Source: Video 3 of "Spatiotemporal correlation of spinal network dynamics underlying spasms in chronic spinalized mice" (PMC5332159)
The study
The authors cut the mouse spinal cord at the second sacral segment (S2), which affects only the tail muscles and leads to tail spasms over weeks. They use recordings, calcium imaging and optogenetics to ask what spinal interneurons and motor neurons do during spasms.

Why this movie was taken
It compares population activity of excitatory interneurons in isolated sacral cords from acutely transected (control) and chronically transected mice during low-threshold electrical stimulation of a dorsal root. Vglut2Cre;R26-GCaMP3 mice express the calcium sensor GCaMP3 in excitatory (Vglut2) neurons. Pseudocolour shows the change in fluorescence (ΔF/F); the colour scale is not given. The view is the cut transverse face of one half of the cord, 10x objective, 20 frames/s, with white outlines and Dorsal (top) and Ventral (bottom) labels. The opening title card names the control cord; the chronic cord presumably follows. Playback speed, scale bar and exact stimulus timing are not stated.

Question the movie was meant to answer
Where and when does calcium change in excitatory neurons after dorsal root stimulation, and does this differ between control and chronically transected cords?

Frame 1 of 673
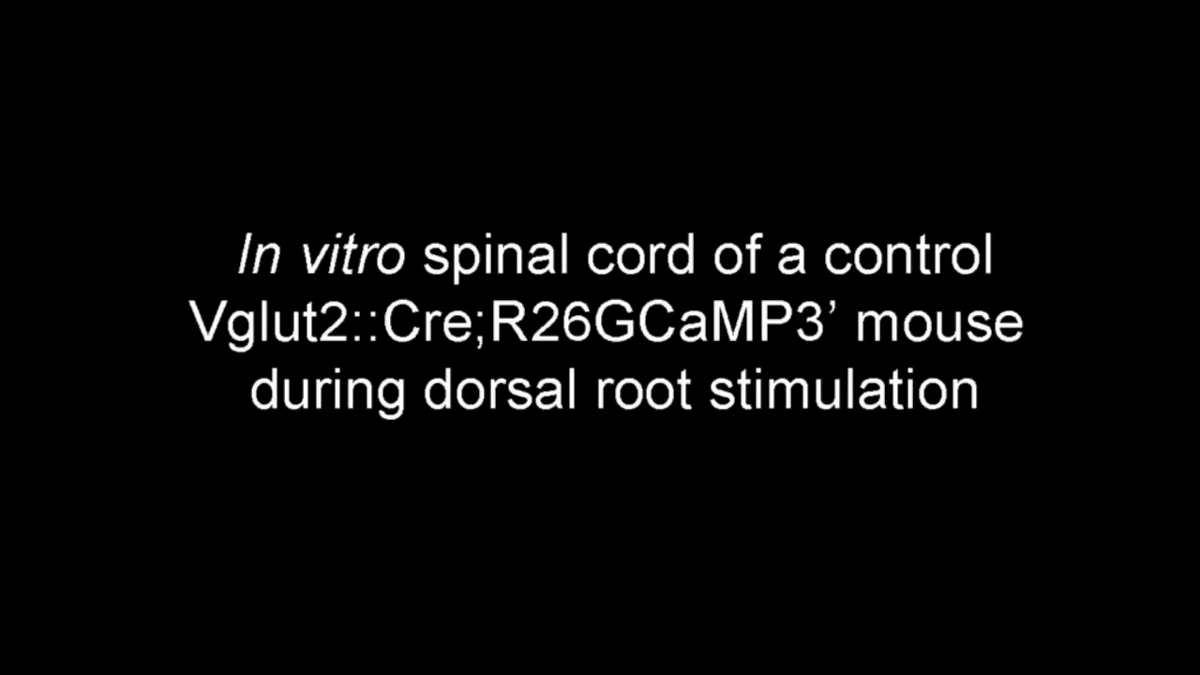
The system is an isolated sacral spinal cord, kept alive in vitro, in which excitatory Vglut2 neurons carry the calcium sensor GCaMP3. Sensory axons enter through the dorsal root and release glutamate onto dorsal and intermediate neurons, and the largest, lowest-threshold fibres also reach motor neurons in the ventral horn. Vglut2 interneurons relay and amplify this input through their connections with one another and with motor neurons, while inhibitory interneurons normally limit how far and how long the excitation spreads. When Vglut2 neurons fire, calcium enters through voltage-gated channels and glutamate receptors, and GCaMP3 brightens. The sensor is slower than the spikes, so ΔF/F reports pooled activity across cell bodies and neuropil rather than single action potentials.

Low-threshold root stimulation will test how a brief sensory volley recruits this network. After chronic transection, other work shows that motor neurons regain excitability and inhibition weakens; whether the interneurons also respond more strongly or for longer is the question here.

The control cord comes first, as the title card states; according to the background it is acutely transected, so its circuits have had little time to remodel. No tissue is visible yet, so its resting calcium and its response remain unknown.

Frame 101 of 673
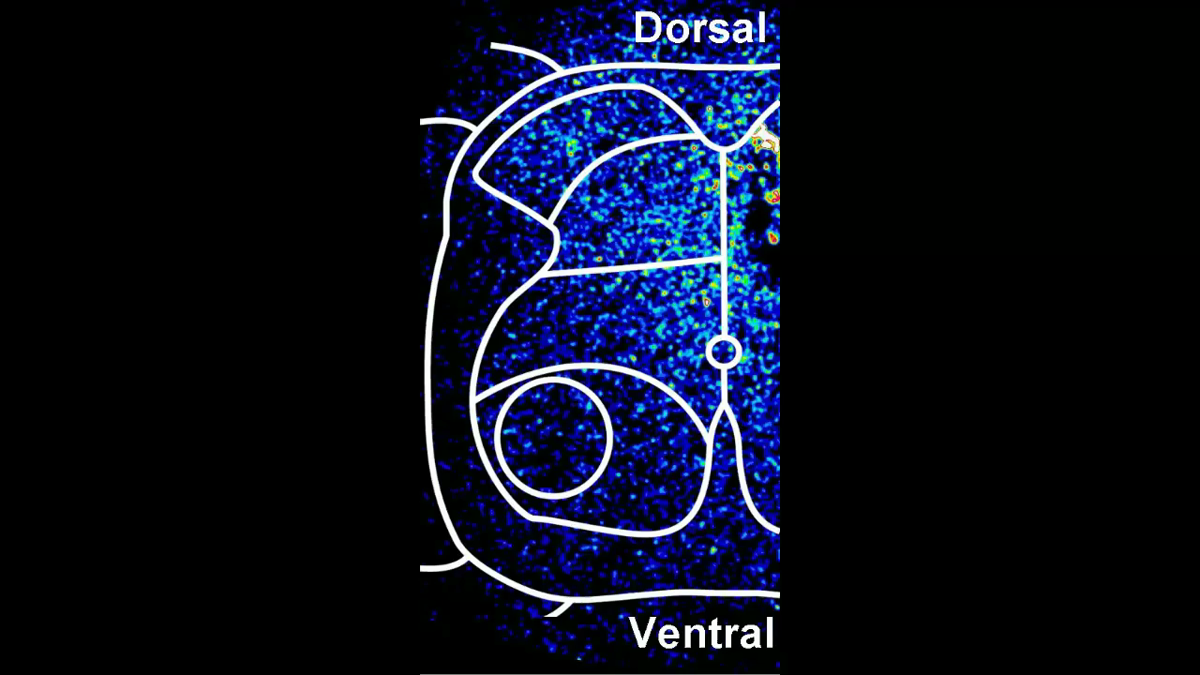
The control cord's Vglut2 network appears to be near rest, or at most weakly active. Its ΔF/F is low and broken into fine speckle, with no coherent focus of excitation in the half outlined here. The speckle is denser in the dorsal horn and in the medial intermediate grey matter above the central canal. It is sparse in the ventral horn, including the circled lateral area, which probably marks the motor nucleus.

Sensory axons synapse heavily on excitatory neurons in the dorsal and intermediate zones, so the pattern would fit a small sensory response or ongoing background firing. However, similar speckle lies outside the cord outline, so much of it is probably noise that follows baseline fluorescence. The few intense patches across the midline, near the dorsal fissure, may be damaged cells or movement at the cut face.

With only this one view of the tissue and no stimulus marker, I cannot tell whether the root has been stimulated yet; it serves as a provisional baseline.

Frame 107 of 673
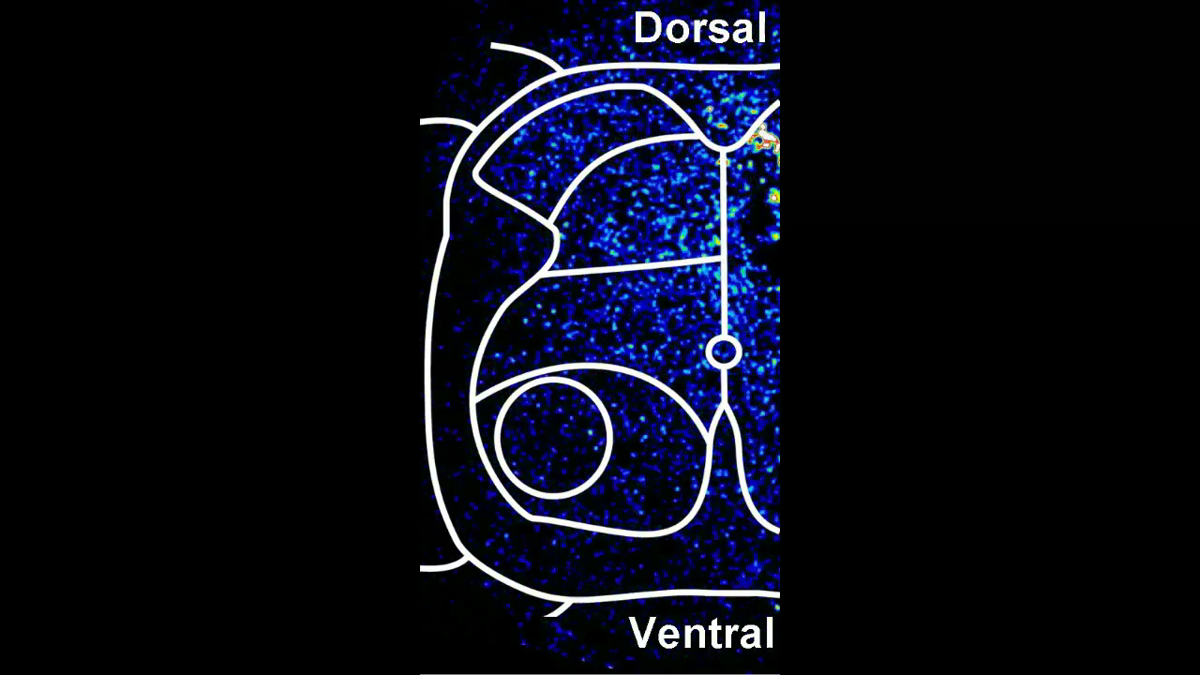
The control cord's excitatory network shows no new recruitment; its ΔF/F falls to about half in every part of the grey matter, leaving sparse speckle that is still densest in the medial deep dorsal horn and near the midline. The ventral horn and probable motor nucleus, already sparse, fall in the same proportion.

If calcium were being pumped out of Vglut2 neurons after a small burst of firing, the regions that had been active should dim more than the others. An equal proportional fall, shared by the tissue across the midline and by white matter, points instead to a common cause, probably bleaching or a settling baseline. A small calcium tail in the dorsal horn cannot be excluded.

The intense patches across the midline shrink by only about a fifth, consistent with a cut-edge artefact. Frame 101 was therefore a poor baseline; this dimmer state is a better provisional one, though stimulus timing remains unknown.

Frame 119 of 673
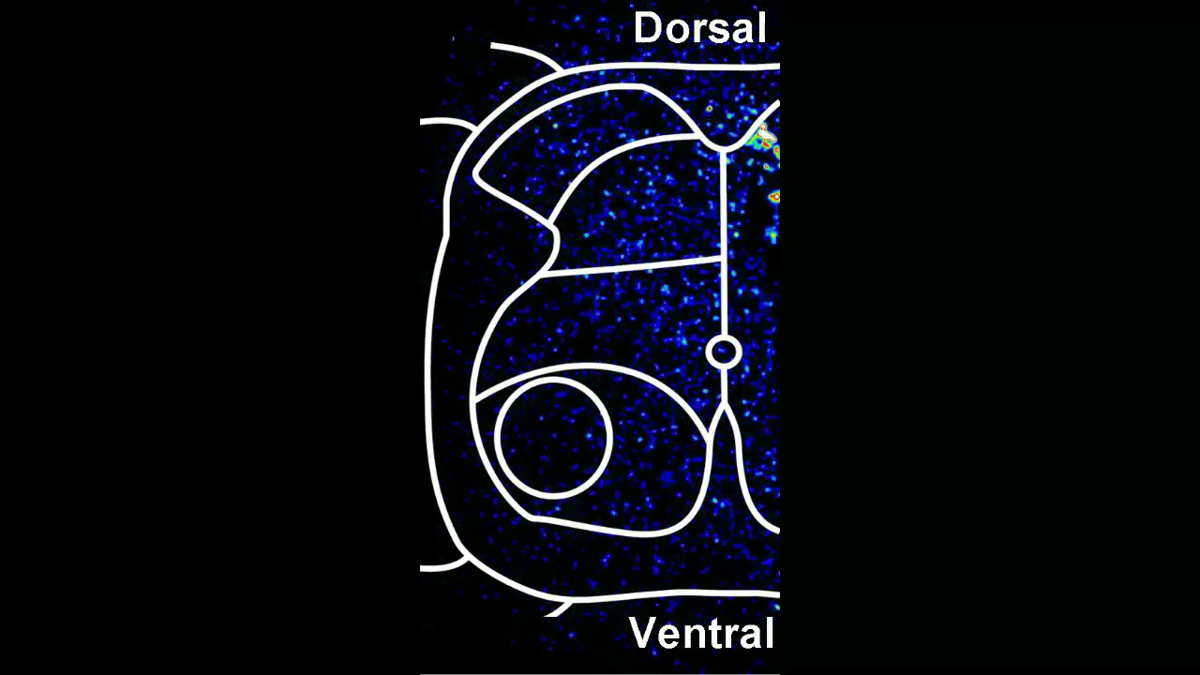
The control cord's excitatory network settles further toward rest, with no sign of a sensory volley recruiting it. ΔF/F falls by another half or slightly more in the dorsal horn, intermediate zone and probable motor nucleus, and by about a third in the rest of the ventral horn.

The slightly steeper dorsal fall could include the tail of a small calcium response, as pumps and exchangers clear calcium and GCaMP3 releases it. But the motor nucleus and the tissue across the midline fall too, so continued bleaching or baseline drift is the simpler explanation. A faint cluster just dorsal to the central canal appears and is gone by the end, so it is no more than flicker. The intense patches across the midline decline much less, which supports a cut-edge artefact.

Frame 107 was therefore not yet baseline; frame 119 is closer, though still falling. Each image is held for about four movie frames here, so frame counts cannot be read directly as real time.

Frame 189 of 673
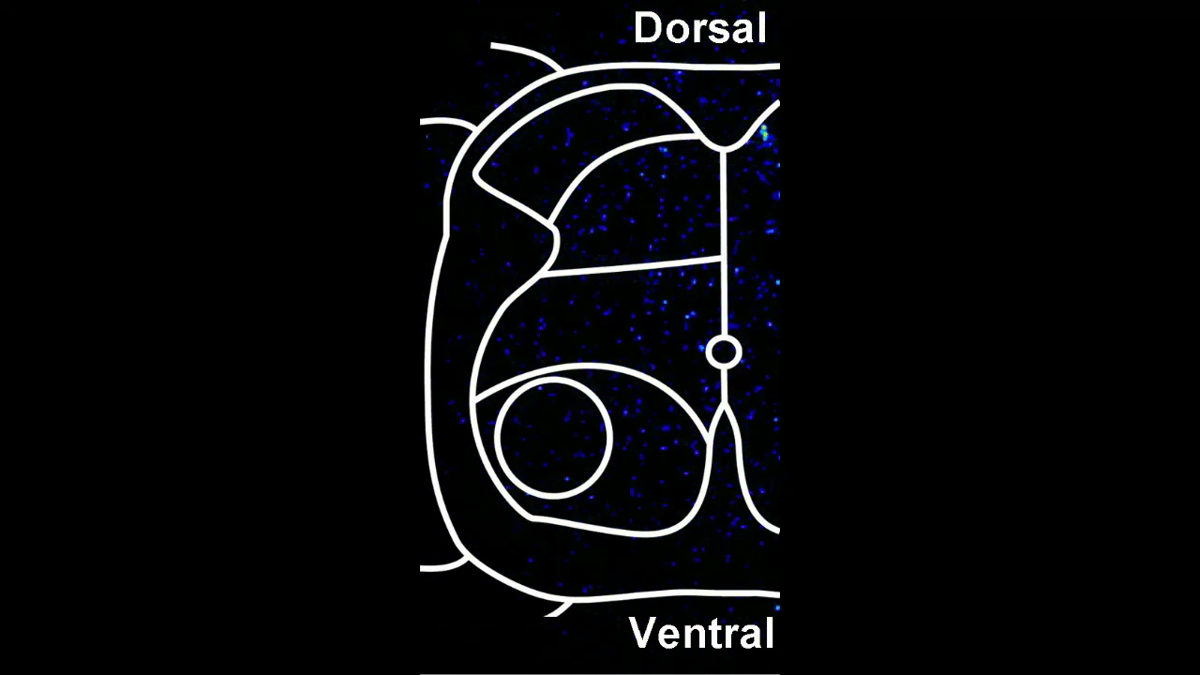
The control cord now responds to the sensory volley, but briefly and mainly in the superficial dorsal horn. ΔF/F starts to rise in the lateral superficial horn at about frame 127, just before the "Stim." marker appears at frame 131, so the marker is only approximate. The horn signal peaks near frame 137, about five times its earlier level, then weakens while the lateral root-entry edge peaks at frame 139. Root afferents probably release glutamate onto dorsal Vglut2 neurons. The edge signal lies outside the grey matter. Afferents that express Vglut2 could carry GCaMP3, but the authors' companion movie shows a similar edge signal in a control cord with the sensor in inhibitory neurons, where afferents should be unlabelled. Movement or another stimulus-linked optical change is therefore at least as likely.

The deep dorsal horn brightens only slightly, which scattered superficial light could explain, and the intermediate zone and ventral horn, including the probable motor nucleus, show no rise. Excitation therefore does not visibly reach ventral Vglut2 neurons; inhibition may contain it, or the volley may simply recruit too few neurons to see.

The marker ends after frame 145, and the response is gone by about frame 153. Speckle and the cross-midline patches keep declining below prestimulus levels, so baseline drift continues.

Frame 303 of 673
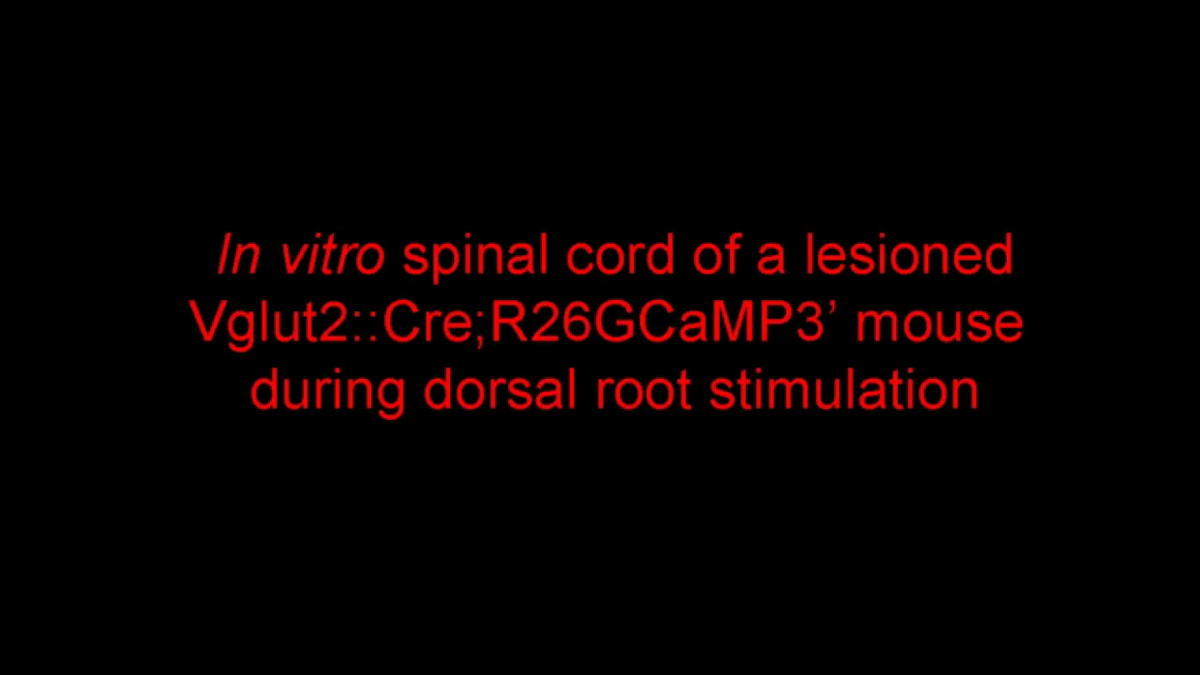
The control cord's excitatory network stays near rest after its brief dorsal response. ΔF/F only flickers as scattered speckle in the dorsal and intermediate grey matter, and no late wave appears in the ventral horn or the probable motor nucleus. In these frames the volley therefore leaves no visible sustained firing among Vglut2 neurons, as expected if the excitation ends before recurrent connections can prolong it. Weak or sparse activity could still be lost in the noise. At about frame 259 the speckle vanishes everywhere at once, including the persistent cross-midline patches, so the recording has ended and the neurons have not fallen silent. Only about 130 movie frames after marker onset were shown, so activity later than that would be missed.

The lesioned cord, presumably the chronic one, comes next. If its interneurons have become more excitable or lost inhibition, the same kind of input should produce a stronger, longer or more ventral calcium signal. None of its tissue is visible yet.

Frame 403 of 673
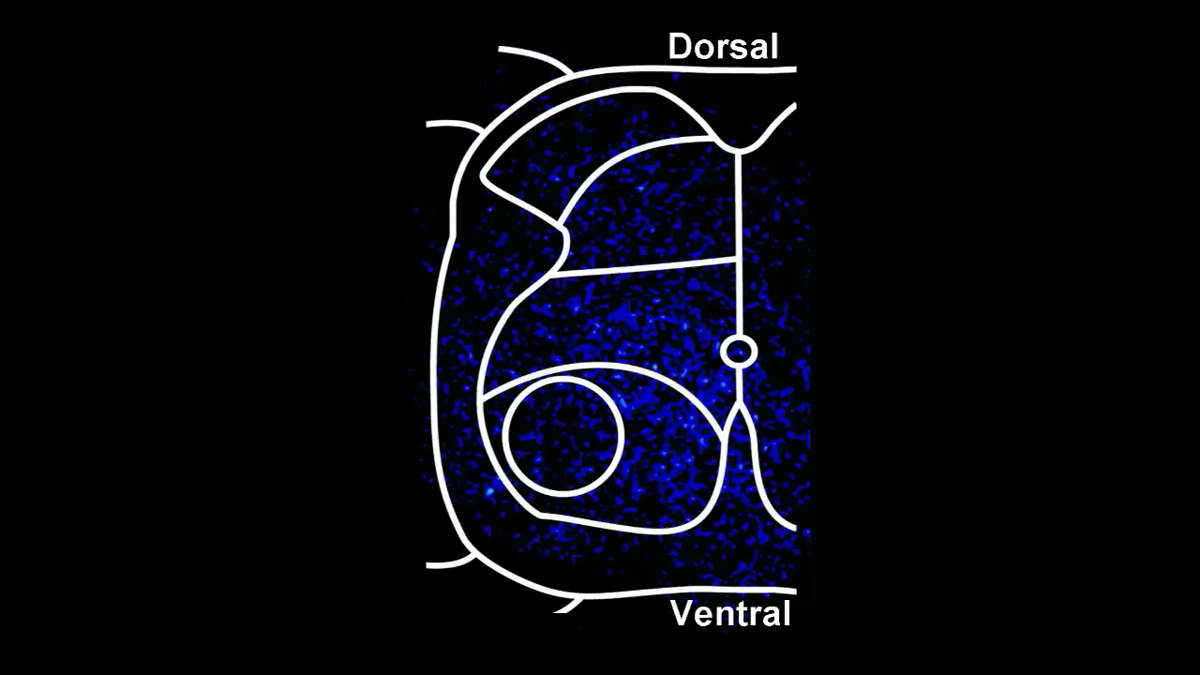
The lesioned cord's excitatory network appears at or near rest before its marked stimulus. ΔF/F is low and finely speckled, with no "Stim." marker and no coherent wave. The speckle is densest in the intermediate grey matter and the medial ventral horn, from around the central canal toward the ventral fissure, and sparser in the dorsal horn and the probable motor nucleus. In the control cord, prestimulus speckle favoured dorsal and medial intermediate regions instead.

The ventromedial grey matter contains excitatory interneurons, including commissural cells, that connect with motor neurons, so ongoing firing there could reflect a more excitable network after injury. That is a guess: speckle also covers white matter, and uneven GCaMP3 expression, cut-face depth or noise could produce the same bias. The motor nucleus may look sparse simply because motor neurons generally express little Vglut2.

With a single view of this tissue, this is only a provisional baseline. A real difference would appear as a ventral signal that rises and outlasts the volley.

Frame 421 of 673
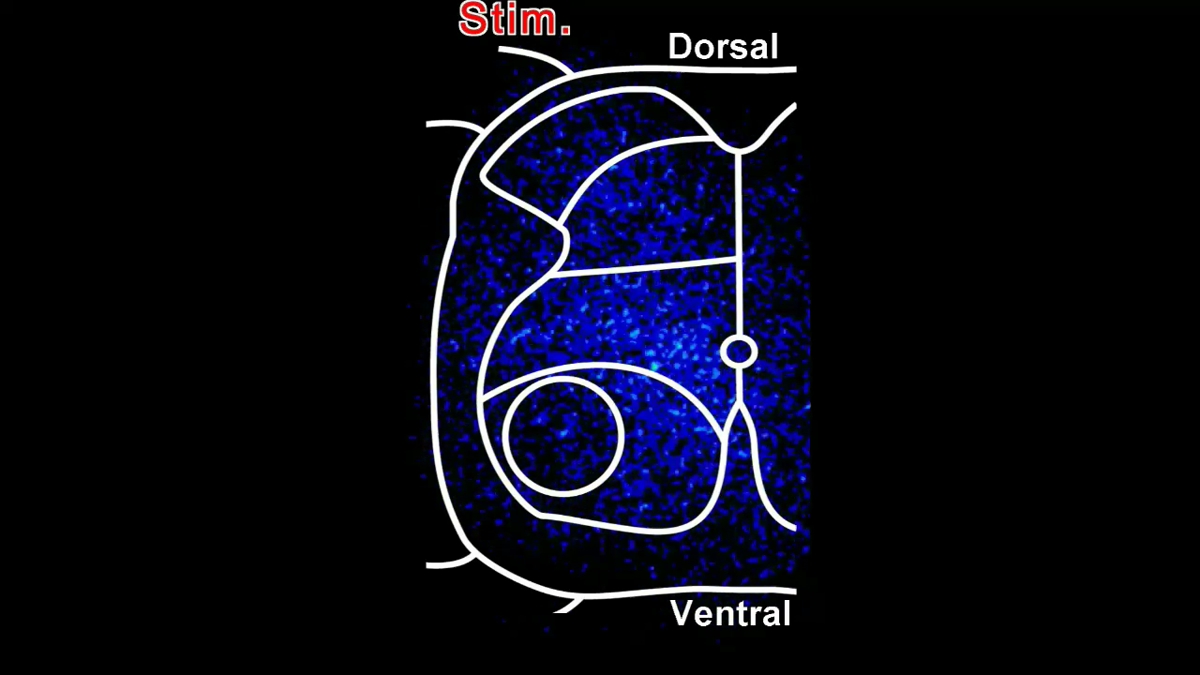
The lesioned cord's excitatory network appears to begin responding to the root volley, and its activity lies deeper than the control cord's did. ΔF/F is still low when the "Stim." marker comes on at frame 413, then rises from about frame 417 in the medial intermediate grey matter beside the central canal. It spreads across the intermediate zone, roughly tripling by frame 421, and strengthens in the deep dorsal horn and the adjoining medial ventral horn. The probable motor nucleus doubles as well but stays dim.

Low-threshold afferents are known to end in the deep dorsal and intermediate zones, so they could excite these Vglut2 neurons directly. The continuing build-up after marker onset suggests that interneurons also excite one another, perhaps with weakened inhibition after injury, but slow GCaMP3 kinetics could contribute. Signal also rises about fourfold in the lateral white matter and doubles across the midline, so scattered light or a baseline shift adds to it; the largest gain, in the medial intermediate zone, is harder to explain that way.

The ventromedial speckle at frame 403 thinned before the stimulus, which weakens my guess of steady ongoing firing there. Whether this response outlasts the volley is not yet visible.

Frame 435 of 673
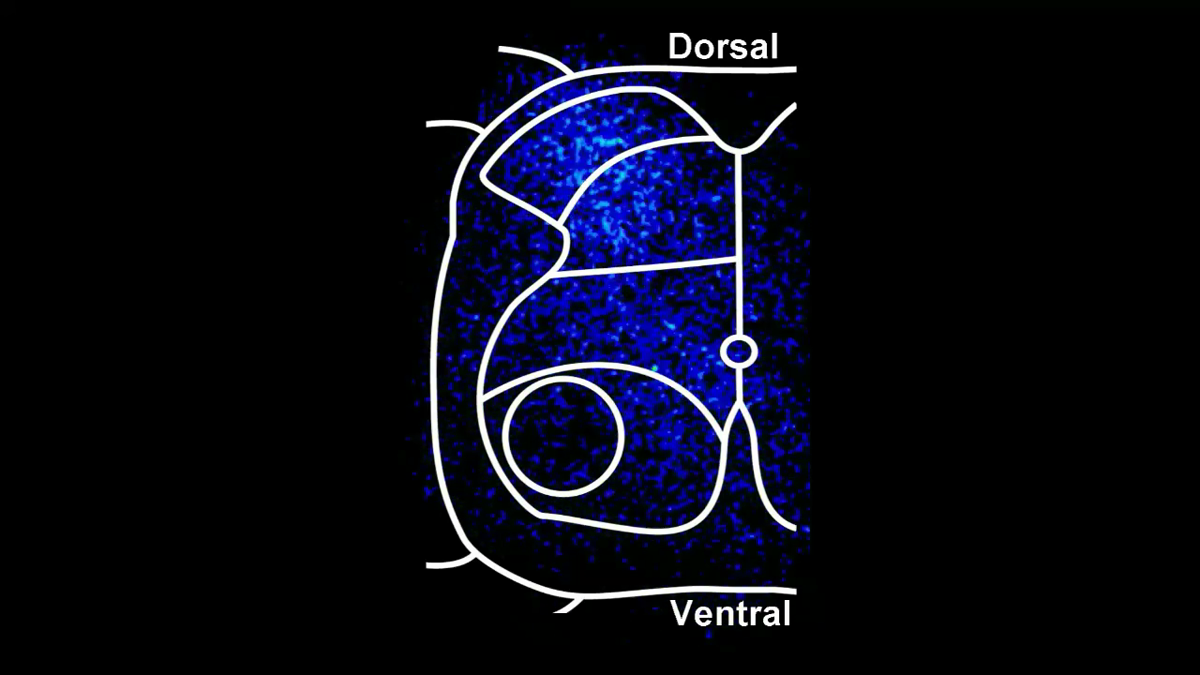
The lesioned cord's dorsal horn now becomes the most active part of its excitatory network, after the earlier intermediate activity has subsided. ΔF/F beside the central canal peaks at about frame 423 and weakens while "Stim." is still on. After the marker goes off at about frame 430, a new signal rises in the central-to-lateral dorsal horn, crossing from superficial into deep layers; the superficial horn triples by frame 435 and is still strengthening. The probable motor nucleus fades back.

Dorsal Vglut2 neurons may be firing through polysynaptic excitation that outlasts the volley, since direct afferent input acts within milliseconds and even slow GCaMP3 should have begun rising during the marker. The marker is only approximate, so this could instead be the direct sensory response, but it would have to be about 20 frames early here, whereas the control response began almost with its marker. Faint signal toward the root entry could include afferents or movement. A baseline shift fits poorly, because dorsal ΔF/F rises while the intermediate zone holds level.

The early fade weakens my frame 421 idea of self-sustaining build-up in the intermediate zone; that signal may have been a brief input or a spontaneous fluctuation.

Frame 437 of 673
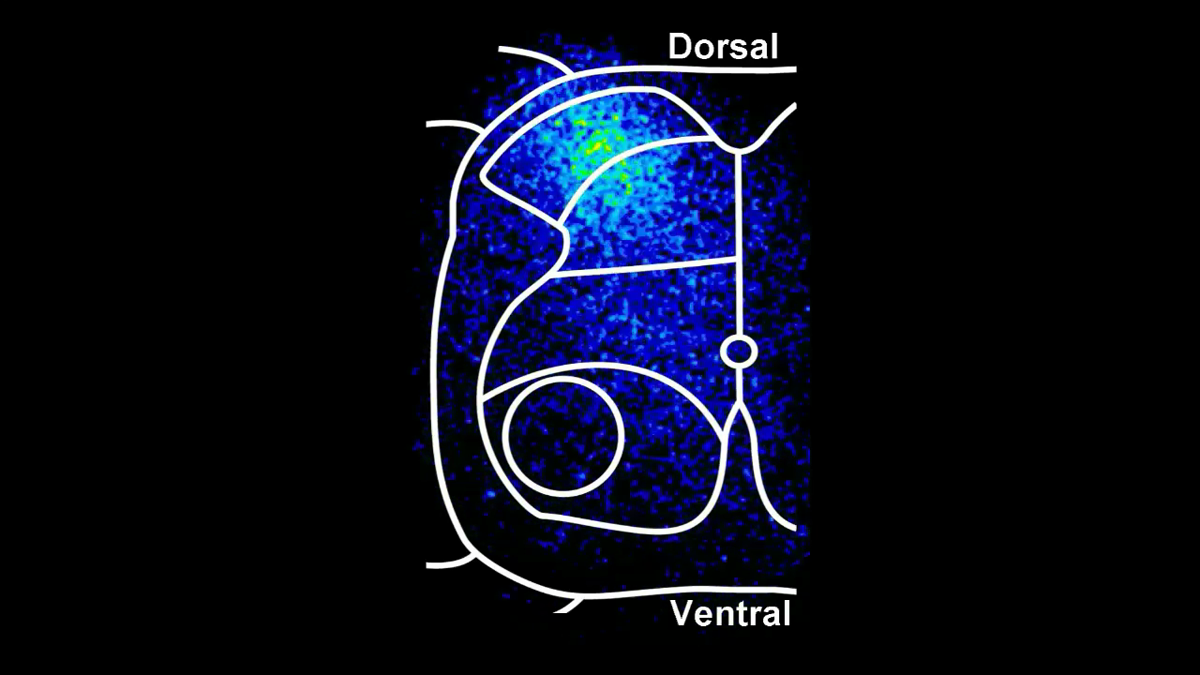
The lesioned cord's dorsal Vglut2 neurons now fire together in a strong burst. ΔF/F more than doubles within the step from frame 435 to 437, with its core straddling the border between superficial and deep dorsal horn and weaker signal reaching the root entry and medial deep horn. This continues the steep rise already under way at frames 433-435 and exceeds the control cord's brief lateral response, though only if the two colour scales match.

So steep a rise suggests that recruitment is accelerating, as it would if dorsal neurons excited one another; a strong direct sensory volley could also do this. GCaMP3's cooperative calcium dependence (PMC4630588) may sharpen the rise, and scattered light probably widens its halo.

The central intermediate zone brightens slightly, perhaps through relayed excitation or scatter. The probable motor nucleus and medial ventral horn hardly change, which argues against a global baseline shift.

